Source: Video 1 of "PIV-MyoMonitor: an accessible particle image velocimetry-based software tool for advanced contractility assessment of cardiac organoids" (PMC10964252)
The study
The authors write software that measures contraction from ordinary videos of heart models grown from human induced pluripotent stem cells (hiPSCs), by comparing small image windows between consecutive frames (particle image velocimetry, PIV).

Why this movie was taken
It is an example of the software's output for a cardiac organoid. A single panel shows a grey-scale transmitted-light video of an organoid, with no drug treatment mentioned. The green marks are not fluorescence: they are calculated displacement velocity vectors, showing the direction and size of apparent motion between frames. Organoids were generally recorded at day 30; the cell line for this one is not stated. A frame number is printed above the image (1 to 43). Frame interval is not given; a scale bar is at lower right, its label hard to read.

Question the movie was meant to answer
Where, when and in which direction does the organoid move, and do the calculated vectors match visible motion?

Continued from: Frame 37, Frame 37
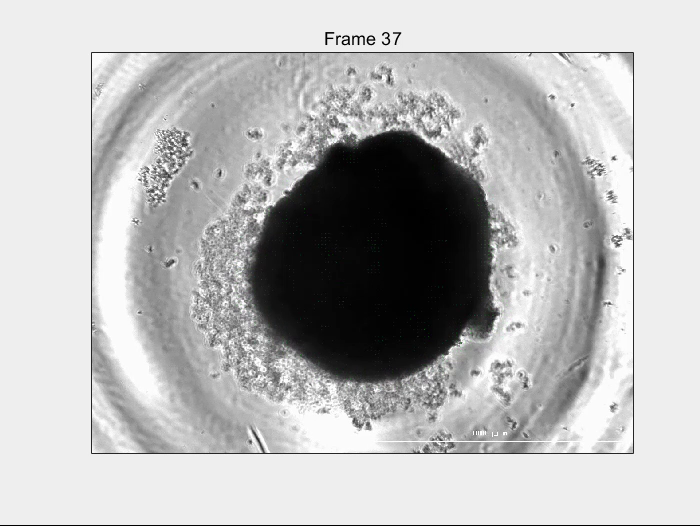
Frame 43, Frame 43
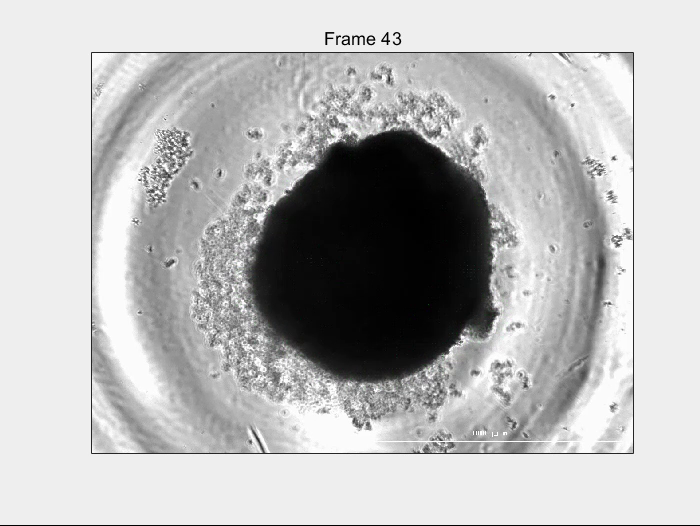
The organoid finishes settling at frame 38 and is then quiet through frame 43, probably resting with low calcium and few cross-bridges cycling. Its lobe, notch, shoulder and bud hold the posture seen before frame 33, the collar cells are at baseline, and the vectors almost vanish, as predicted. The few faint marks at frames 42 and 43 match no visible movement.

Return to the same shape after each active phase supports beating over drift. Contracted shapes with the collar drawn inward came at frames 10 to 11 (weakly), 22 to 23 and 34, and recoils at 12, 24 and 35, so beats are 11 to 12 frames apart. No frame-wide refresh explains this, because the rim also moves at frames 10, 22, 24 and 35, away from the refreshes at 12, 23 and 34. A beat on the same schedule would fall after the movie ends.

Vectors broadly report when the rim moves, but map direction poorly and cannot show whether the opaque interior contracts. The inward pull on the collar now makes frames 22 and 34 the shortening phase. Without the frame interval the beat rate is unknown.

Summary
The organoid is a dense ball of hiPSC-derived heart tissue that beats briefly, with quiet periods between. In such tissue, pacemaker-like cells trigger coupled cardiomyocytes; calcium release starts cross-bridge cycling, and calcium reuptake permits relaxation. None of this is labelled here.

Each clear beat has three steps. The organoid contracts (frames 22 to 23 and 34): collar cells touching it are drawn inward on every side, the diagonal from bud-side shoulder to opposite lower flank shortens by about 1%, and the upper lobe is squeezed out by about 3% of the radius. It then recoils (24, 35): the lobe drops, the outline grows by 0.5 to 1% and the collar is pushed outward, past the resting position. Finally it settles (26, 37). A weaker cycle runs through frames 10 to 14, and frames 1 to 2 look like the end of an earlier one. The organoid holds one resting shape in between. Beats are 11 to 12 frames apart; the rate is unknown without the frame interval.

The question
Partly. The organoid moves most at its upper lobe, with smaller movements of the lower edge, bud and both flanks. The lobe moves outward during contraction and inward during recoil, opposite to the collar, so lobe direction alone would mislead.

The vectors match the timing of rim movement, usually one frame ahead (9, 13, 20, 21, 23, 25, 33, 34, 36). They match direction poorly. At frames 11, 22 and 33, 60 to 80% of the marked area lies deep in the dark core, and each time the whole picture, including the still well, is refreshed at the next frame. Those core vectors are probably a compression artefact. After frame 22 the rim does not move at all. The authors' companion velocity trace of this recording (Video3) has its large peaks at frames 11, 23 and 33, apparently marked as contraction. The steps from 11 and 23 are outward recoil and only that from 33 is contraction, so speed without direction cannot name the phase, and peak heights are partly artefact.

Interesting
First, contraction pushes the lobe out while most of the organoid draws in. The lobe may be softer or contain less muscle, or the lower side may be anchored; tilting could contribute. I am fairly sure of the pattern, not its cause. Side-view imaging, then cardiac troponin T staining of the same organoid, would test this.

Second, the organoid overshoots its resting shape after each contraction, in two alternating forms: frames 1 and 24 look alike, and so do 12 and 35, each pair 23 frames apart. A beat of about 11.5 frames, sampled half a frame later each time, could produce this; true beat-to-beat alternation is the other explanation. Confidence is low. Faster imaging with a calcium reporter would separate them.

Third, the contraction at frames 10 to 11 moves the lobe only about a third as far as the later ones. Calcium release may have been weaker, or sparse sampling may have missed the peak. Long, fast recordings of calcium and edge motion, with and without electrical pacing, would tell, and blebbistatin would show whether the overshoot needs myosin.

